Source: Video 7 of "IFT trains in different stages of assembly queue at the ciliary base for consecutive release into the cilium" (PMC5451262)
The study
The authors use TIRF microscopy of living cells, mainly the green alga Chlamydomonas reinhardtii, and a focused laser to bleach fluorescently tagged IFT proteins, to study how IFT trains are put together. Trains move from the flagellar base to the tip (anterograde) and back (retrograde); a pool of IFT proteins surrounds each of the two flagella-bearing basal bodies.

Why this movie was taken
It is part of an assay in which the pool at one of a cell's two basal bodies is bleached with a brief laser pulse; the other basal body and flagellum serve as control. Top: a cell expressing KAP-GFP, a tagged kinesin-2 motor subunit, in the fla3 mutant. Bottom: a cell expressing IFT54 tagged with NG (labelled IFT54-NG), an IFT-B particle protein, in an ift54 mutant. In both, brightness reports the tagged protein. The caption directs viewers to the right-pointing flagella. Images at 10 fps, shown at 2x speed; timer mm:ss; scale not stated.

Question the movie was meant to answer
After one basal body pool is bleached, what happens to fluorescent IFT traffic in the attached flagellum, and how do the two proteins compare?

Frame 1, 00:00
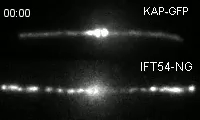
Each cell extends two flagella from neighbouring basal bodies, where IFT proteins gather in a pool and assemble into trains. Kinesin-2 pulls trains to the tip, where they are remodelled, and dynein returns them to the base. KAP links the kinesin-2 motor to this system, while IFT54 belongs to the IFT-B particles that form the train itself. Bleaching one pool tests whether departing trains draw on that local stock, and how quickly unbleached protein replaces it from the cell body, the returning flagellar traffic or the sister pool.

KAP-GFP is now concentrated in two very bright, adjacent basal pools, with only weak, fairly continuous signal along both flagella. That fits earlier work in *Chlamydomonas*, in which kinesin-2 rides trains outward but largely diffuses back, blurring individual trains [PMC5662288]. IFT54-NG instead marks discrete clusters along both flagella, probably trains, although one frame cannot give their direction; the spots at the flagellar ends may be trains turning around.

The IFT54 cell is already asymmetric: its right-pointing flagellum is dim near the base but bright farther out, whereas the left one carries clusters right up to the pool. The two halves of the basal pool are about equally bright, which argues against a bleach already delivered; a chance gap between trains or uneven TIRF illumination is likelier.

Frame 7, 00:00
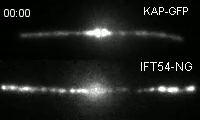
Trains of IFT54-NG are running outward in both flagella, but only the left flagellum is being resupplied with bright ones. In under a second its spots shift tipward, with more strong spots emerging from the pool behind them. In the right flagellum a bright train and two fainter ones behind it also advance at a similar pace, as expected for kinesin-2 transport, yet only faint signal follows from the base, so the dim stretch lengthens.

Because the edge of this dim stretch travels with the trains, uneven illumination is now unlikely. The right half of the IFT54 pool stays as bright as the left, so the stretch is probably a chance gap in departures: the pool holds labelled protein that has simply not left for a while.

Both KAP-GFP pools remain intensely bright, so there is no sign of bleaching there. Signal bulges from the right pool into the flagellar base, and faint patches ahead of it drift tipward, probably motor-loaded trains leaving.

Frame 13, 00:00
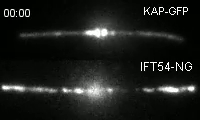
The right IFT54 pool sends out another labelled train, ending the gap in departures: a compact IFT54-NG spot brightens at the flagellar base and moves a short way outward. It is dimmer than the strongest trains leaving on the left, but it shows that this base is active and labelled, so the dim stretch ahead of it was a pause between trains. The gap itself keeps travelling outward behind the bright trains, whose neighbouring spots blend together, perhaps as trains bunch up or pass one another. The right tip signal stays put, probably protein held there for remodelling.

In the left flagellum, trains keep advancing at a similar pace and the leading cluster nears the signal at the tip.

Both KAP-GFP pools remain intense. The bulge from the right one has become a more distinct patch just outside it, consistent with a kinesin-2-loaded train starting outward.

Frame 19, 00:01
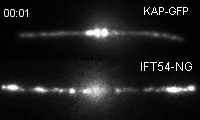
The IFT54-NG cell is moving trains outward from both bases, but the left flagellum still receives the stronger ones. There, the two nearest trains advance steadily and a bright new one emerges from the pool, while the leading cluster gathers nearer the tip. In the right flagellum, the dim train that had just left runs outward at a similar pace, confirming that it is genuine anterograde transport, but no comparably bright train follows.

The gap ahead of it is now partly filled with weak signal, and one faint IFT54-NG spot appears to move from the outer edge of the gap toward the base. It is probably a retrograde train, driven by dynein, carrying particles back from the tip. Returning trains can thus put signal in the gap without any recovery of the basal pool.

KAP-GFP now shows a faint patch moving tipward in the outer right flagellum, consistent with motors riding a train. The patch outside the right pool has separated from it and creeps outward, slower than the outer patch, which supports reading it as a motor-loaded train just leaving. Both KAP-GFP pools remain bright, with no visible bleach.

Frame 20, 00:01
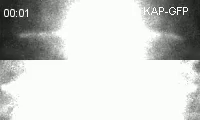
The bleaching pulse is now hitting both cells. It should permanently darken the fluorophores in the targeted basal pool, while the proteins themselves probably stay in place and remain able to join trains. The sudden glare over both bases is laser light saturating the camera, not a rise in KAP or IFT54, and it hides which pool is hit and how completely.

Trains already far out should escape the focused beam and keep their label. The outer KAP-GFP flagella are indeed still visible through the glare, but almost all the IFT54-NG traffic is hidden, so train movement cannot be followed here.

Until this moment the right IFT54 pool was as bright as the left, so the dim stretch seen there was a natural gap between trains. That matters for what follows, because IFT54 traffic on the right was already sparse near the base, and a gap alone will not prove that bleached protein has entered trains.

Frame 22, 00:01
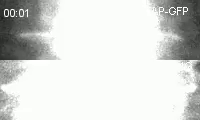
The bleaching pulse is still being delivered, so the targeted pools are probably continuing to lose fluorescence while IFT carries on beneath the glare. The glare around the KAP-GFP bases has widened, which is scattered laser light rather than motors spreading into the flagella. It now covers the bright proximal stretch of the right flagellum, so no train departure can be read there.

The outer parts of both KAP-GFP flagella remain labelled, so motors beyond the beam have kept their fluorescence. In the IFT54-NG cell, signal reaches farthest out along the two flagellar axes, consistent with labelled protein still near the tips, but saturation hides individual trains.

The pulse's length matters: any train leaving the pool, or returning to it, while the beam is on could be bleached too. The darkened population may therefore include protein passing through the base as well as the resident stock.

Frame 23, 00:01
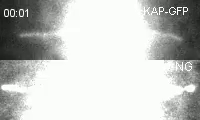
The outer parts of all four flagella have kept their labelled IFT proteins through the pulse so far, so the bleaching has not reached the protein already delivered there. As the glare shrinks in both cells, IFT54-NG shows strongly at the tips: a compact spot at the right tip, set off by a narrow waist from signal nearer the base, and a longer bright stretch on the left. These probably combine the tip signal with trains that had been closing on it, though saturation merges them. This labelled stock matters because dynein can carry it back toward the bleached base.

KAP-GFP instead lies fairly evenly along the outer flagella, with no strong tip accumulation, as expected if kinesin-2 leaves trains there and diffuses away.

The glare may be shrinking because fluorophores under the beam are being destroyed, or because the pulse is ending. The bases remain hidden, so neither pool's loss nor any train departure can be judged yet.

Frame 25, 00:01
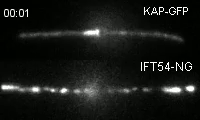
The pulse is over, and the right KAP-GFP pool has lost nearly all its signal while its sister stays bright, only slightly dimmed at the beam's edge. The kinesin-2 stock at one basal body can therefore be darkened largely on its own, with no immediate refill across the short distance between the two. The motors are probably still there, but dark. Weak KAP-GFP persists along the right flagellum, including a faint patch partway out, probably motors that left before the beam.

The IFT54-NG base is less cleanly divided: diffuse, grainy haze remains around both pools. Above that haze the right pool has lost roughly three quarters of its signal and the left about a third, so the left flagellum is an imperfect control. Both flagella keep their trains. On the right, a bright stretch just short of the tip has not moved, with weaker spots nearer the base that cannot yet be assigned a direction.

These spots predate the bleach or were beyond its reach, so they are not recovery. The test is whether later departures from the right base carry label.

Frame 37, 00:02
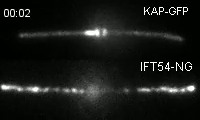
The right basal body is already recruiting unbleached kinesin-2, while no clear IFT54 refill can be seen in the other cell. Within about a second, KAP-GFP steadily reappears as a compact patch beside the bright sister pool. The new motors probably come from cytoplasmic protein exchanging with the pool; the sister pool or motors diffusing back from the flagellum could also contribute. None has visibly left yet: the faint KAP patch partway out drifts tipward, leaving a dim proximal flagellum.

The right IFT54-NG flagellum now shows a clearer bleach effect. Its last labelled trains run outward, identifying the weak spots as mostly anterograde, and no labelled train follows. Dark trains may be departing, or departures may have paused. The left flagellum still carries label close to its base.

Just short of the right tip, a bright stretch of IFT54-NG keeps its place while a train emerges from it and joins the tip signal, where arriving trains are probably remodelled.

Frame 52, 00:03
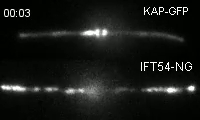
Labelled IFT54-NG is now returning along the flagella, while neither base shows clear resupply. In the right flagellum, the last labelled train runs outward into the distal signal. Weak signal then spreads back into the proximal gap, its leading edge moving toward the base, as expected for dynein-driven trains carrying unbleached protein. The sharper gap behind the tip signal may mark trains that have left the tip.

On the left, outer trains still advance tipward, but a bright cluster moves baseward and nears the pool. Label near this base is therefore not evidence of new departures, further weakening this flagellum as a control. Both IFT54 pools remain hazy, so the returning protein has not visibly accumulated there.

KAP-GFP keeps accumulating in the right pool, which now approaches its sister's brightness. Its rapid recovery again suggests exchange with unbleached motors, probably from the cytoplasm. The proximal right flagellum stays dim, so refilling has not yet produced a visible departure. The left pool, by contrast, extends into its flagellum, perhaps a motor-loaded train leaving.

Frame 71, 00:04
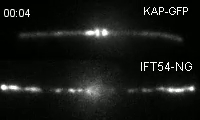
Traffic of labelled IFT54 in the right flagellum is now one-way near the base. The weak spots there run into the basal haze, and a second group follows them baseward, faster than outgoing trains, while no labelled train comes out to meet them. Dynein is therefore probably delivering unbleached IFT54, but departing trains, if any, are still dark. The returning protein does not yet seem to be reused.

The left flagellum differs: its bright cluster reaches the pool, but labelled trains leave past it and run tipward. They are somewhat dimmer than the trains that left before the pulse, as expected if the beam also clipped this pool. The left base brightens slightly, partly because the returning cluster arrives there.

KAP-GFP contrasts sharply. The left pool's extension shortens as a faint patch separates and drifts tipward, supporting departure of a motor-loaded train. The refilled right pool stays bright, and its proximal flagellum shows only weak, diffuse signal. This could be motors entering or diffusing back; no discrete train shows that the recovered stock is in use.

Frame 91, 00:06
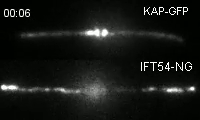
The refilled right KAP pool starts to feed its flagellum: between 00:05 and 00:06 a faint KAP-GFP patch appears just outside the pool and moves tipward, while the pool stays bright. It is probably the first motor-loaded train built from motors recruited after the bleach, about three and a half seconds after the pulse. The left KAP patch meanwhile travels toward the tip at about the IFT54 train pace, supporting kinesin-2 riding a train.

Labelled IFT54 trains leave steadily on the left, a bright one following the dimmer ones, so this pool still supplies labelled protein. Trains going both ways pass here; some brief brightening is probably returning trains crossing outgoing ones.

On the right, no labelled train comes out. The nearest IFT54-NG spot continues into the base and faint, unresolved signal fills the proximal part. The base itself has crept back to about half its pre-bleach signal above the haze, from returning or cytoplasmic protein, which is far slower than the motor's refill. Some labelled IFT54 is thus at the base but absent from departing trains, as expected if these are built from protein queued before the pulse; paused departures remain possible.

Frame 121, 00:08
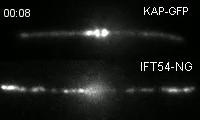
The refilled KAP-GFP pool keeps loading trains: a second faint patch detaches from the right pool and runs steadily to mid-flagellum behind the first, while the pool beneath it stays bright. Motors recruited after the bleach are therefore probably boarding trains within seconds of arriving. Weak patches on a diffuse background are modest evidence, but their steady outward course fits kinesin-2 riding trains better than diffusion.

The right IFT54-NG flagellum remains different. A spot from the distal flagellum runs back toward the base, fading as it nears it, and another group follows, with no labelled train coming out against them. Dark IFT54 still near the base probably fills the departing trains, while returning protein is not promptly reused.

In the left flagellum, a spot brightens at the base, probably as incoming and outgoing trains overlap, and then a string of labelled trains advances outward. IFT assembly thus continues in this cell, making a general pause an unlikely reason for the right side's darkness.

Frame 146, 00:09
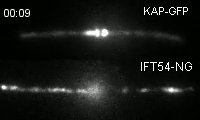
The right IFT54 base sends out its first clearly labelled train since the bleach. The nearest returning spots run into the haze and vanish, leaving the proximal part briefly almost dark; at about 00:08.8 a compact spot then leaves the base and moves steadily tipward. No clearly labelled train had left for roughly seven and a half seconds, so unbleached IFT54 is probably now reaching new trains after the darkened protein queued at the base has been used. The departure follows a returning train's arrival within about 0.2 seconds, so direct reuse is possible, but this may be coincidence.

At the right tip, most of the IFT54-NG signal leaves at about 00:08 as one bright group that moves baseward through the bright stretch behind it, probably dynein carrying away a stock no longer renewed by labelled trains.

Recovered kinesin-2 also keeps leaving. The earlier KAP-GFP patch continues into the outer right flagellum, and another emerges behind it from the still-bright pool. The left flagellum sends a bright string of IFT54 trains outward, so the long labelled gap on the right was local, and it was about twice as long as the motor's.

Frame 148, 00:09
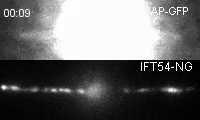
A second bleaching pulse is hitting the KAP-GFP cell while the IFT54-NG cell is left alone. The glare is centred roughly on the refilled right pool, so that pool is probably the target again, although saturation hides both bases. Darkening the motors recruited since the first pulse tests how deep their supply is: a large, freely exchanging cytoplasmic stock should refill the pool again, whereas a small reserve should give a weaker recovery. The outer KAP-GFP flagella still show faintly, so motors there keep some label.

IFT54 transport continues in the other cell. On the left, trains separate into distinct spots and a compact one brightens just outside the base. On the right, the newly departed labelled train moves slightly farther tipward, while the group that left the tip comes baseward toward it, kinesin-2 and dynein carrying IFT54 in opposite directions along the same flagellum.

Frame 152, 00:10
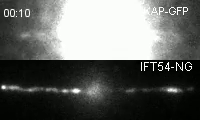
The left IFT54-NG base keeps supplying strong trains: the compact spot just outside it moves steadily tipward and brightens. Part of the cluster ahead of it separates and moves back toward it, probably a dynein-driven train meeting the outgoing one, so some of that brightening may be overlap rather than extra IFT54.

In the right flagellum, the labelled outgoing train keeps advancing and meets a returning one, so the two briefly merge into an elongated spot. This train left about seven seconds after the bleach. It is dimmer than the left trains, but this flagellum's trains already were before the pulse; against those it carries roughly four fifths of the signal. Once departures regain label, they probably contain a substantial share of unbleached IFT54 rather than a trace.

The KAP-GFP pulse continues with slightly receding glare, so its pools remain unreadable. Weak patches in the outer left flagellum show that motors there retain their label.

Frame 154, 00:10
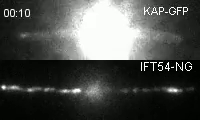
The elongated IFT54-NG spot in the proximal right flagellum resolves into two, one nearer the base and one farther out. This supports a dynein-driven train having crossed a labelled outgoing one, each keeping its course. The outer spot is dimmer than the left trains, in keeping with the generally dimmer traffic on this side, so its brightness alone does not show that most of its IFT54 is bleached. Farther out, another faint spot sits on the baseward side of the bright distal stretch, consistent with continued return traffic.

On the left, the strong spot near the base holds its place while those ahead of it shift tipward. Opposing trains overlapping there could explain this, so its brightness is not a clean measure of one departure.

The KAP-GFP glare contracts sharply, as the pulse ends or its target fluorophores are destroyed. Both outer flagella reappear with weak label, so motors there again escaped the beam. The bases stay saturated, and neither the second loss nor any refill can be judged.

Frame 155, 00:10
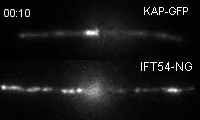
The second pulse has again emptied the right KAP-GFP pool of most of its label, so the motors recruited after the first pulse really were held at this basal body. Its sister stays clearly visible but loses almost a third of its signal, so this pulse spilled over more than the first. Weak KAP-GFP persists from the middle to the outer right flagellum, including the patch that left the refilled pool just before this pulse. With only haze at the base and little signal just beyond it, any return of label can now be read as fresh recruitment.

In the right IFT54-NG flagellum, the two spots that separated keep diverging: the inner fades toward the base while the outer edges tipward. This strengthens the crossing interpretation and the case for a labelled departure, though no other clear outgoing train follows.

On the left, the strong signal near the base splits into a pair farther out and a compact spot beside the pool, probably a new departure behind outgoing trains, although an incoming train could also explain it.

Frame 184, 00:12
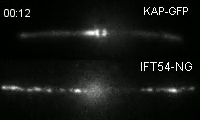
The bleached basal body has recruited kinesin-2 a second time. A compact KAP-GFP patch reappears within about half a second of the second pulse and brightens over the next second or so, though it stays smaller than its sister. The partly dimmed sister pool brightens over the same seconds instead of losing label to its neighbour, so a large cytoplasmic motor stock exchanging rapidly with both pools is the likelier source. The proximal right flagellum stays dim, with no visible departure yet; the residual KAP patch farther out drifts tipward and fades.

In the right IFT54-NG flagellum, the labelled outgoing spot runs steadily into the bright distal stretch, confirming it as an anterograde train. Fainter signal behind it also appears to shift tipward, perhaps a weakly labelled train barely above background, but the proximal part is nearly dark again. On the left, several bright trains leave in succession. One clear labelled departure in this period, against several on the left, suggests that unbleached IFT54 reaches right-hand trains unevenly, unlike the rapidly renewed motor.

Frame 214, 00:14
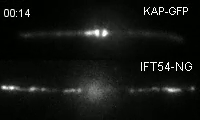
The second refill of the bleached basal body is now nearly complete: about four seconds after the pulse, its KAP-GFP patch roughly matches its sister, which has regained much of its own loss. Both pools recovering together, for a second time, argues for a large soluble motor reserve, probably cytoplasmic, rather than a small stock used up by the first refill or a transfer from one pool to the other. The proximal right flagellum carries only weak KAP signal, and no departing train can be followed clearly yet.

IFT54 traffic on the right is again two-way. A spot leaves the distal flagellum, runs baseward faster than the outgoing trains on the left and fades near the base, as expected for dynein. At about the time it arrives, a labelled train leaves and moves tipward through the proximal half. Such a coincidence fits returning protein being loaded again, but crossing trains would look similar. On the left, labelled trains keep leaving, though they too are fading under imaging, so brightness late in the movie understates how much IFT54 both sides carry.

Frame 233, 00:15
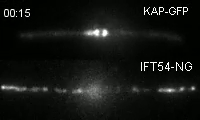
Labelled IFT54 trains keep leaving the bleached side. The innermost right-hand spot runs outward toward the bright distal stretch, and behind it faint IFT54-NG signal appears just beyond the basal haze and follows at a pace close to that of outgoing trains on the left. About 13 seconds after the bleach, unbleached IFT54 is therefore reaching new trains, either recycled from returning traffic or recruited from the cytoplasm. These trains are dimmer than those on the left, but trains on both sides have faded since the start by a similar proportion, so the right side need not still be loading mostly dark protein. On the left a new spot gathers at the base as earlier ones advance, and one farther out barely moves while others pass it, perhaps a paused train; rare pauses are known in surface-attached flagella [PMC3679542].

The refilled right KAP-GFP pool stays as bright as its sister. Faint signal creeps out from it along the proximal flagellum, probably the first recruited motors leaving after the second pulse, though too diffuse to follow as a clean train.

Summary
Trains assemble at the basal bodies; kinesin-2 carries them outward and dynein returns them, about one and a half times faster. Before the pulse, IFT54-NG marked discrete trains, while KAP-GFP filled both pools and only weakly labelled the flagella. At about 00:01, pulses darkened the right KAP pool and most of the right IFT54 pool, also dimming the left IFT54 pool by about a third.

KAP returned within about a second and neared its sister's brightness by 00:03; faint patches left this pool from about 00:05. A second pulse, in the KAP cell only, ended at about 00:10 and also dimmed the sister pool. Both recovered by 00:14, suggesting a large soluble motor reserve.

In the right IFT54 flagellum, the last labelled trains left around the pulse. Returning spots then entered the base, which regained only about half its signal in six seconds. A labelled train left at about 00:08.8, and two more clear ones from 00:13. The gap probably reflects trains built from bleached IFT54 already queued at the base.

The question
Largely. After bleaching, the right flagellum lost labelled IFT54 departures for about seven and a half seconds, while the left kept sending labelled trains, slightly dimmed at first. KAP-GFP refilled most of its pool within two seconds and sent out a labelled patch about three and a half seconds after the pulse, so kinesin-2 exchanges at the base and boards trains faster than IFT54. Probably IFT54 is already committed to assembling trains, whereas motors join shortly before departure.

After the gap, right IFT54 trains were dimmer than left ones, but they were before the pulse too; allowing for overall fading, they give no clear sign of lasting depletion. KAP patches are faint, saturation hides part of the pool changes, and the natural pre-bleach gap shows that chance pauses occur. One cell per protein cannot give reliable timings.

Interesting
1. Returning IFT54 usually vanishes at the right base with no departure (around 00:04 and 00:05), yet labelled trains leave just as others arrive at about 00:08.7 and 00:13. Some trains may be reloaded directly. Low confidence, because two coincidences can be chance. Test: photoactivate IFT54 only in the distal flagellum and time labelled departures from either base.

2. A bright IFT54 stretch just short of the right tip stays in place throughout while trains pass through it. The one outgoing train measured across it did not brighten, which favours extra stationary protein, perhaps stalled trains, over closer contact with the glass. Low to moderate confidence. Test: bleach only that stretch and measure its recovery.

3. The left KAP pool repeatedly extends into its flagellum (00:00, 00:03, 00:13), more than the right. Motor-loaded trains may queue there, or this base may lie better in focus. Low confidence. Test: two-colour KAP and IFT54 imaging in many cells, comparing older and younger basal bodies.

